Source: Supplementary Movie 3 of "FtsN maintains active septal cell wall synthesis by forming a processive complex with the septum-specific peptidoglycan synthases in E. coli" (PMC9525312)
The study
The authors use live fluorescence imaging and single-molecule tracking in Escherichia coli to ask how FtsN, an essential division protein, behaves at the division site and how this relates to FtsZ and to septal cell wall synthesis.

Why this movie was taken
It is one of three example recordings (Movies 3-5) of single FtsN molecules in living cells. The cells make FtsN-Halo-SW, a fusion with a Halo tag inserted after residue E60, as their only FtsN; no drug treatment is mentioned for this movie. The tag is sparsely labelled with the dye JF646, so a bright spot (grey scale) reports a labelled FtsN molecule. Epifluorescence, 647 nm excitation, with a cylindrical lens, so spot shape also depends on depth. Single panel. The yellow outline is presumably the cell outline; in the related figure a yellow arrow marks the septal line scan used for the kymograph. One image per second, 100 ms exposure, clock 0 to 150 s. Scale bar 500 nm.

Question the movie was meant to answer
How does the position of a single labelled FtsN molecule behave over time?

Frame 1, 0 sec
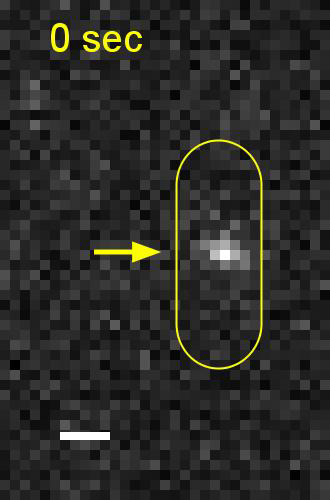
FtsN is a late-arriving, essential division protein in E. coli. A short cytoplasmic tail binds FtsA, a single helix crosses the inner membrane, and in the periplasm an essential segment helps switch on the septal wall synthase FtsWI, while the terminal SPOR domain binds glycan strands stripped of their stem peptides (PMC9426451). The Halo tag after E60 lies just outside the membrane. FtsN could therefore follow treadmilling FtsZ through FtsA, travel with active synthase, or stay bound to the wall. In other E. coli work, FtsZ-linked motion runs at roughly 30 nm/s and synthesis-linked motion at about 8-9 nm/s (PMC10390529), so one-second sampling over 150 s should separate these from a stationary molecule.

At the start, a labelled FtsN sits at the middle of a cell about 2.3 µm long, level with the arrow, as expected for a molecule at the division site. Its light is compact, but this is only weak evidence that it is held: an inner-membrane protein diffusing at about 0.06 µm²/s, as measured for the related synthase PBP2 (PMC7840769), would spread only some 150 nm during the 100 ms exposure. It lies some 60 nm to one side of the long axis, so it is probably on the upper or lower face of the septal ring. The spot is broader across the cell, but the cylindrical lens could cause that, and one frame cannot show movement.

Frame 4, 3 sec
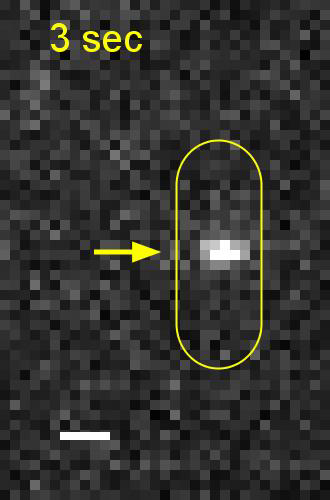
The FtsN molecule remains held at the division site. It appears at the same midcell position in each one-second sample, level with the septum and slightly off the long axis, with no steady shift around or away from it. A membrane protein diffusing freely would typically wander several hundred nanometres in three seconds, so this persistence strengthens the case for binding to the division machinery or to septal glycan.

What it is bound to is still open. Steady motion with treadmilling FtsZ would have carried it about 90 nm by now, whereas its centre varies by less than 40 nm with no trend, so that is already less likely, though four samples are few. Travel with active synthase would amount to only about 25 nm, which cannot yet be told from standing still. The brighter, wider spot now does not show that more FtsN has arrived: its intensity rises and falls between samples, probably from dye and photon fluctuations or small changes in depth.

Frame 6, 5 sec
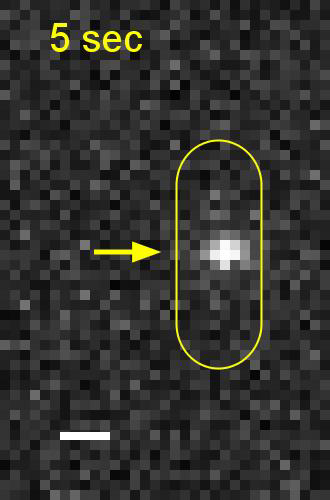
The FtsN molecule is still held at the septum, with no displacement larger than the scatter between samples. Its centre shifts by only some 25 nm from 3 to 5 s, away from the long axis, and this leaves no net change since the start. It has neither escaped along the membrane nor dimmed out, so the attachment has now lasted at least five seconds.

This adds to the case against a sustained run with treadmilling FtsZ, which at about 30 nm/s would have carried a molecule on the upper or lower face of the ring some 150 nm since the start. Travel with active synthase would cover only about 40-45 nm, so slow processive movement and stationary binding to glycan or to inactive division proteins both remain possible. The spot has become slightly less stretched across the cell, but changes of this size between samples probably reflect photon noise or slight depth shifts rather than a new binding state.

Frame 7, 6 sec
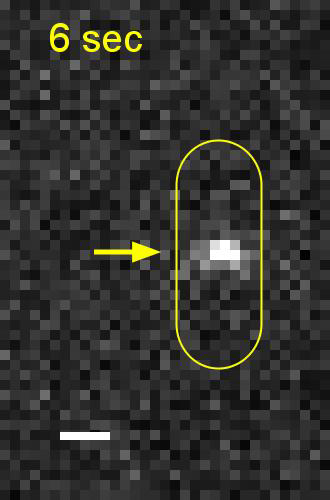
The FtsN molecule stays bound at the septum, with no resolvable movement in this second. Its bright core covers the same few camera pixels just off the long axis, still level with the division site. Only the dim fringe around it differs, which fits photon noise or a slight change in depth better than release or a change of partner.

Six seconds of FtsZ-linked travel at about 30 nm/s would have carried it some 180 nm, nearly two pixels. Near the middle of the cell's width, motion around the ring lies mostly in the image plane, so a steady run of that size should show. Its absence makes continuous FtsZ-driven motion less likely for this stretch, though not for later. Synthase-linked travel would amount to only about 50 nm, half a pixel, so slow processive movement and static binding still cannot be told apart by eye.

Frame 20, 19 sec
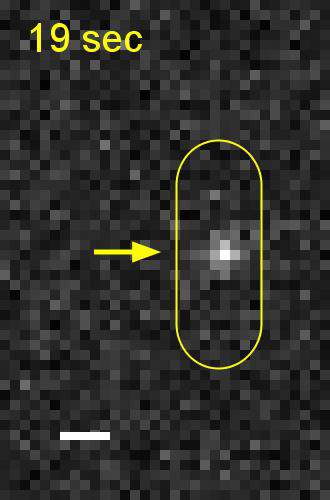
The FtsN molecule is still held at the septum and shows no net travel over these 13 seconds. Its centre varies from second to second by only 10-20 nm, slightly off the long axis, and the net shift since the start is under about 20 nm. Continuous travel with treadmilling FtsZ for 19 s at about 30 nm/s would have taken it some 570 nm along the ring, enough to reach the side of the cell, so that can be set aside here.

Steady travel with active synthase is now ruled out as well: at 8-9 nm/s it should have covered about 150-170 nm, several times more than the scatter. Only a run much slower than 8-9 nm/s, or a brief one that reversed, could be hidden. Stationary binding therefore fits best, perhaps through the SPOR domain to stripped glycan or to a paused synthase complex; the movie cannot say which. The spot is dimmer now, but it dimmed similarly at 10 s and had recovered by 11 s, so this does not indicate release.

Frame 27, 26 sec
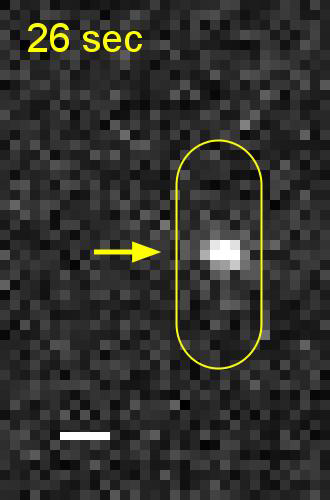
The FtsN molecule keeps its place at the septum, so a single attachment, or quick rebinding at the same spot, has now lasted 26 s. Its centre stays within about 30 nm of its average position at every second, level with the division site and slightly off the long axis, with no drift building up in either direction.

Steady travel with active synthase since the start would by now amount to some 210-235 nm, and even on a partly constricted ring most of that should show from this position, against a measured net shift of less than about 20 nm. A short run that reversed, or a far slower one, could still be missed. Immobile binding fits best, probably to denuded glycan or to a division complex that is not moving.

The signal is strongest at 26 s, but only in this one sample after a dimmer one at 25 s, so it probably reflects dye fluctuation or focus. A second labelled FtsN passing by cannot be excluded.

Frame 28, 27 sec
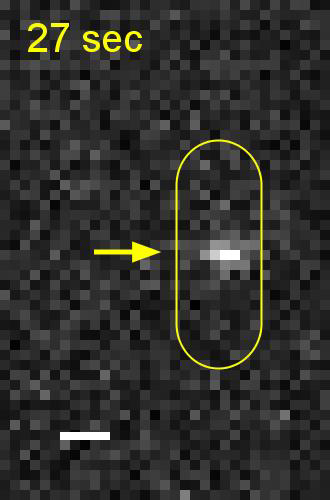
The FtsN molecule stays bound at the same place on the septum, with no resolvable movement in this second. Its two brightest pixels lie within the bright core seen at 26 s, level with the division site and slightly off the long axis.

The signal has fallen back from its one-second peak, and no separate spot has appeared elsewhere in the cell. That fits a brief fluctuation in dye emission or focus. A second labelled molecule that bound for under a second or so and then diffused away, too blurred to see, is less likely but not excluded. The dimming is not release, because a compact spot remains.

One second adds little to the test of motion: synthase-linked travel would cover under 10 nm and FtsZ-linked travel about 30 nm, both below one pixel. The case for immobile binding still rests on the lack of drift over the whole 27 s.

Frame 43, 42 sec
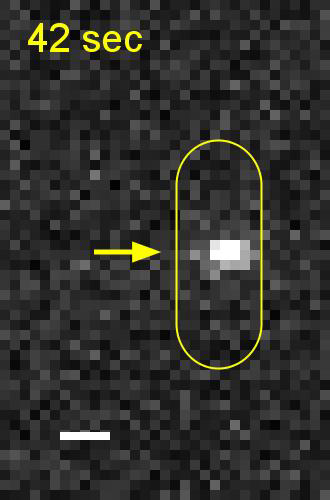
The FtsN molecule is still held at the same place on the septum after 42 s, so the attachment, or repeated rebinding to one site, is long-lived. Its centre across the cell stays within about 35 nm of its average position, slightly off the long axis, and its small shifts between samples do not add up in either direction.

Steady travel with active synthase since the start would by now amount to roughly 340-380 nm, enough to carry the molecule most of the way to the side of an unconstricted cell, whereas no net shift beyond about 15 nm has built up. Continuous synthesis-linked motion is therefore ruled out here, although short runs that reverse or pause could be missed.

The signal dips twice, at 37 s and at 40 s, each time to about two-thirds of its usual strength, and recovers within a second; by 42 s it is strong, in the same place. It never goes dark. Brief dips with full recovery fit fluctuating emission or focus; replacement by another labelled FtsN is possible but less likely with sparse labelling. The partner, glycan or a stationary division complex, remains unknown.

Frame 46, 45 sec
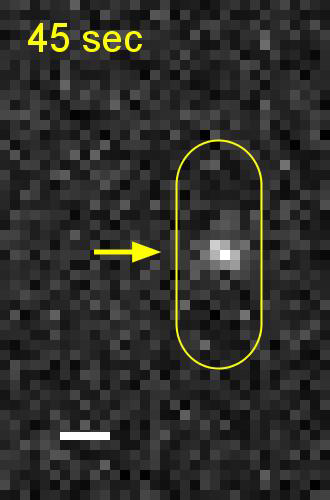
The FtsN molecule remains bound at the septum, although its centre moves about 50 nm toward the long axis over these 3 s. That step is larger than most over such a time, and would be about 16 nm/s, between the synthase and FtsZ speeds. It is unlikely to be a real run, however: it starts from the furthest position the molecule has yet shown, at 42 s, and ends only some 15 nm from its average over the preceding 42 s. The evidence for immobile binding is still the lack of accumulated drift, now over 45 s.

The signal weakens from its 42 s peak to a steady level by 44 s, and the spot narrows. Release should instead replace the compact spot with a diffuse blur within one sample, and bleaching of a single dye should remove it in one step. The graded dimming therefore probably reflects changing emission or depth while FtsN stays attached. A second labelled molecule briefly adding light to one side near 42 s could explain both the peak and the shift, but no separate spot is seen leaving.

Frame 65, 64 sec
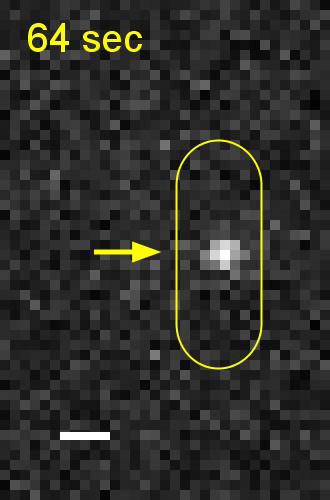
The FtsN molecule has now stayed at one place on the septum for 64 s, with no net movement over the last 19 s. Its centre moves back and forth by about 20 nm around one position, which is scatter rather than a run. Steady travel with active synthase would have added about 150-170 nm in this interval, or some 510-580 nm since the start, bringing it close to the side of an unconstricted cell.

The duration also bears on the partner. In other work, FtsZ subunits sit still within treadmilling filaments but turn over in roughly ten seconds or less (PMC11473364), so FtsA linking FtsN to a single FtsZ subunit would probably not hold it this long. Denuded glycan, whose binding to the SPOR domain is presumed stronger than FtsN's binding to FtsA (PMC9426451), or a paused synthase complex fits better, though rapid local rebinding remains possible. The dimming at 45 s was not the start of a loss: the signal stays modest to 49 s and is strong again at 50 s, and bright samples recur at 55 and 60 s.

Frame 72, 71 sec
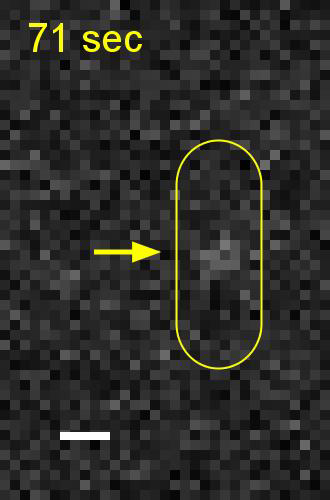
The FtsN molecule stays at the same place on the septum until 70 s, then loses about two-thirds of its signal within one second. From 64 to 70 s its centre moves by only 10-20 nm, back and forth. Steady synthase-linked travel would add only about 50 nm here, so the case for immobile binding still rests on the lack of accumulated drift, now over 70 s.

At 71 s only a faint, uneven patch remains at the site, and no spot appears elsewhere in the cell. This is the deepest loss so far, well below the dip at 40 s. The light from the whole cell falls along with the spot, so FtsN simply letting go and spreading its light over the membrane does not explain it; more likely the dye blinked or bleached partway through the exposure. The residual light has not clearly shifted along the septum, so nothing suggests a run. Only the next samples can show whether this loss lasts.

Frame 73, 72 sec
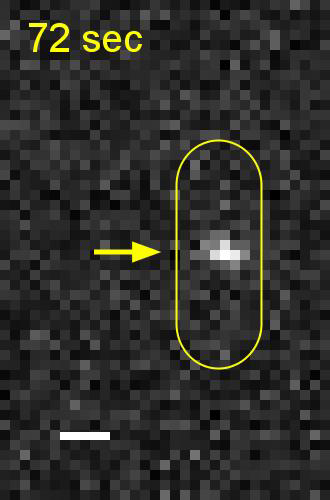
The FtsN molecule is still attached at its original place on the septum, and the loss of signal at 71 s was only a brief interruption. A compact, strong spot is back one second later, level with the division site and slightly off the long axis, within about one camera pixel of its position before the drop.

This return rules out permanent bleaching of the only dye at 71 s. Lasting release is also unlikely, since a freed membrane protein would typically wander several hundred nanometres in a second. The likeliest cause is a blink covering part of the 100 ms exposure: JF646, like related silicon rhodamines, can switch between fluorescent and dark forms. Release with immediate rebinding at the same site, or replacement by another labelled FtsN, remains possible but less likely.

The attachment therefore probably continues unbroken past 72 s, still without accumulated drift, which fits immobile binding. The partner remains unidentified.

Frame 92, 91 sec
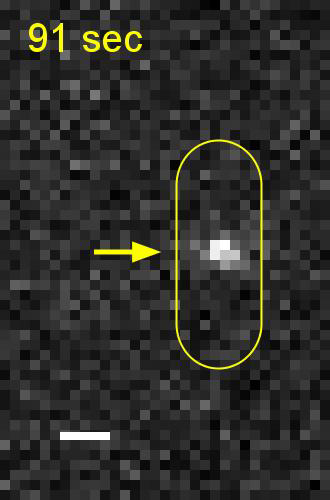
The FtsN molecule is still held at the same place on the septum after 91 s. Its largest excursion is about 45 nm away from the long axis, reached at 75 s and gone by 76 s, with no lasting change since then. Such reversals fit localisation noise better than a short run.

Steady travel with active synthase would by now total roughly 730-820 nm, enough to carry the molecule past the side of an unconstricted ring, yet its net shift is under about 20 nm. One caveat is that the dye does not reveal the septum's diameter, but circling could hide in this scatter only on a ring a few tens of nanometres across, and no slow, regular swing is seen.

The signal weakens to about two-thirds of its usual strength for three samples, at 79-81 s, with the spot still in place, and is bright again at 86-87 s, so dimming again does not mean loss. Prolonged immobility fits a glycan-bound or otherwise stationary FtsN. If the SPOR domain holds it, enough denuded glycan must probably persist locally for binding or rapid rebinding, despite wall turnover.

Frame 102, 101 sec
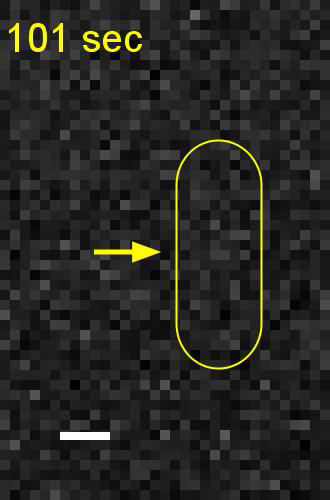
The FtsN molecule stays at its place on the septum through 100 s, and one second later its signal is gone. It neither slides away nor fades beforehand: at 100 s the spot is stronger than average. In the last two samples, 99 and 100 s, its centre lies some 40 nm nearer the long axis than its average, more than neighbouring samples have previously shifted together. That could be a small shift of FtsN or its anchor, but two samples cannot show a run. Until then no drift had accumulated, so immobile attachment, or rebinding at the same site, lasted about 100 s.

The loss is more complete than at 71 s, with nothing above noise at the septum or elsewhere in the cell. A dark dye, blinked or bleached, is the simplest explanation: a freed FtsN with its dye still lit should leave its light spread through the cell, and the cell as a whole is no brighter than its surroundings. The background across the field is also lower in this one sample, so a lapse in excitation is possible. Only later samples can show whether the loss lasts. The 100 s is therefore a minimum binding time, as the dye may have failed before FtsN let go.

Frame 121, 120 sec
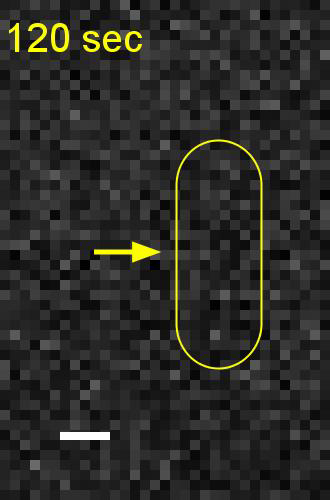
The labelled FtsN molecule no longer reports from the septum: none of the samples from 101 to 120 s shows a compact spot at the old site or anywhere else in the cell. The earlier near-dark sample lasted only a second, so a dark period of about 19 s is probably permanent bleaching of the dye, although a long-lived dark state remains possible. The background is back at its usual level by 102 s while the spot stays absent, so a lapse in excitation does not explain the loss.

At 107 s a few weakly brighter points lie in the cell body just beyond the septum, but they are gone a second later and barely exceed noise. They carry far less light than the attached molecule did, so they are no evidence that a freed FtsN with its dye intact is diffusing in the membrane.

FtsN itself may still be bound, unseen. No other labelled molecule has taken up the site, as expected with sparse labelling, so this says nothing about whether unlabelled FtsN occupies it.

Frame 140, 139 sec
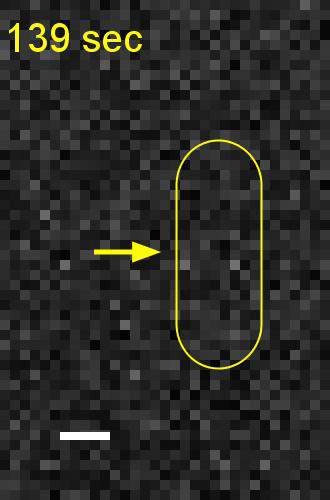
The labelled FtsN remains undetectable: through 139 s no compact spot returns to the septum or appears elsewhere in the cell. The single brighter points near the septum at 139 s are no stronger than isolated ones outside the cell, so they are noise, not rebinding.

The signal has now been absent for about 38 s, against a single near-dark second earlier, which strengthens the case for a bleached dye. Had FtsN let go with its dye intact, its light would still be in this short cell, spread out, and it would have had many chances to be caught again at the septum. Neither is seen: the cell as a whole shows no clear excess over its surroundings. That argues strongly against release of a molecule that is still fluorescent, though FtsN could have let go after its dye failed.

The lack of any new spot also gives no support to the idea that other labelled FtsN molecules had been replacing the first, although their dyes could have bleached too. The immobile binding time remains a minimum of about 100 s.

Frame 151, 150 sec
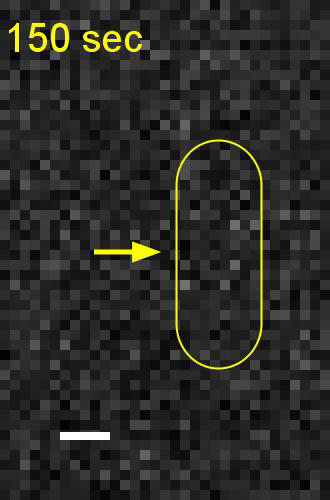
The labelled FtsN stays undetectable to the end of the recording, about 50 s after it was last seen, so a bleached dye remains the likeliest explanation. No compact spot forms at the septum or elsewhere in the cell. The slightly brighter points at the cell's side at 146 s, and the scattered ones around the septum at 150 s, resemble the noise outside the cell, so they show neither rebinding nor diffusion.

Taken as a whole, the movie shows one FtsN molecule held at one place on the septum for about 100 s, its centre scattering by only some 15 nm, without the accumulated drift expected from steady travel with treadmilling FtsZ or active synthase. FtsN can therefore stay at the division site without sustained motion, probably on denuded glycan or a stationary division complex. Telling these apart would need, for example, a SPOR-domain mutant. One molecule cannot show how common this state is.

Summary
FtsN links the cytoplasmic division machinery to septal wall synthesis: its tail binds FtsA, its periplasmic segment helps activate FtsWI, and its SPOR domain binds denuded glycan. In principle it could follow treadmilling FtsZ (roughly 30 nm/s in other work), travel with active synthase (8-9 nm/s), or stay bound in place. Here one labelled FtsN stays at midcell, slightly off the long axis, from 0 to 100 s. Its centre scatters by about 15 nm and its net shift is under about 25 nm. Its signal dips by about a third at 37, 40 and 79-81 s and by two-thirds at 71 s, each time returning at the same place, probably through dye blinking or changes in emission or depth. At 101 s the signal is gone, and neither a spot nor a diffuse excess appears in the cell through 150 s, most likely because the dye bleached. FtsN was therefore probably immobile for at least 100 s, held by denuded glycan or a stationary division complex.

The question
This labelled FtsN molecule stays at one place on the septum, with no sustained directional movement, for as long as it can be seen. The frames at 0, 19, 45 and 91 s show the same position within about 20 nm, and the return at 72 s supports continued attachment. By 91 s, steady synthase-linked travel would have covered 730-820 nm. In the study's companion recordings (Movies 4 and 5), other FtsN molecules do move visibly across the septum, by roughly 270 nm over the first 100 s in Movie 4, so motion of that size would have been seen here. Later single-molecule work reports that FtsN molecules that do move show only the slow, synthesis-linked speed (PMC10390529). The movie answers clearly for net position over 0-100 s; only brief, reversing runs of a few tens of nanometres could be missed. It cannot identify the partner, show whether FtsN let go after its dye failed, or show how common immobility is.

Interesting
1. FtsN stays for about 100 s or more, whereas FtsZ subunits turn over in roughly ten seconds or less in other work (PMC11473364). This suggests an anchor other than one FtsZ subunit; I am fairly confident, although rapid local rebinding could mimic it. Dwell times in FtsA-binding and SPOR mutants, corrected for bleaching, would test it.

2. The FtsN site persists although septal wall is normally built and degraded. If glycan is the anchor, denuded strands may last more than a minute locally; this is speculative. Altering amidase activity, which makes these strands, or lytic transglycosylases, which remove them, should shift dwell times.

3. FtsN sits some 40 nm nearer the long axis in its last two samples, 99 and 100 s, than on average before. This could be slack in its long periplasmic linker, a step of its anchor, or the first moment of a run cut short by bleaching; with two samples, noise is not excluded and confidence is low. Longer-lived dyes, with fixed cells to measure localisation error, would tell.

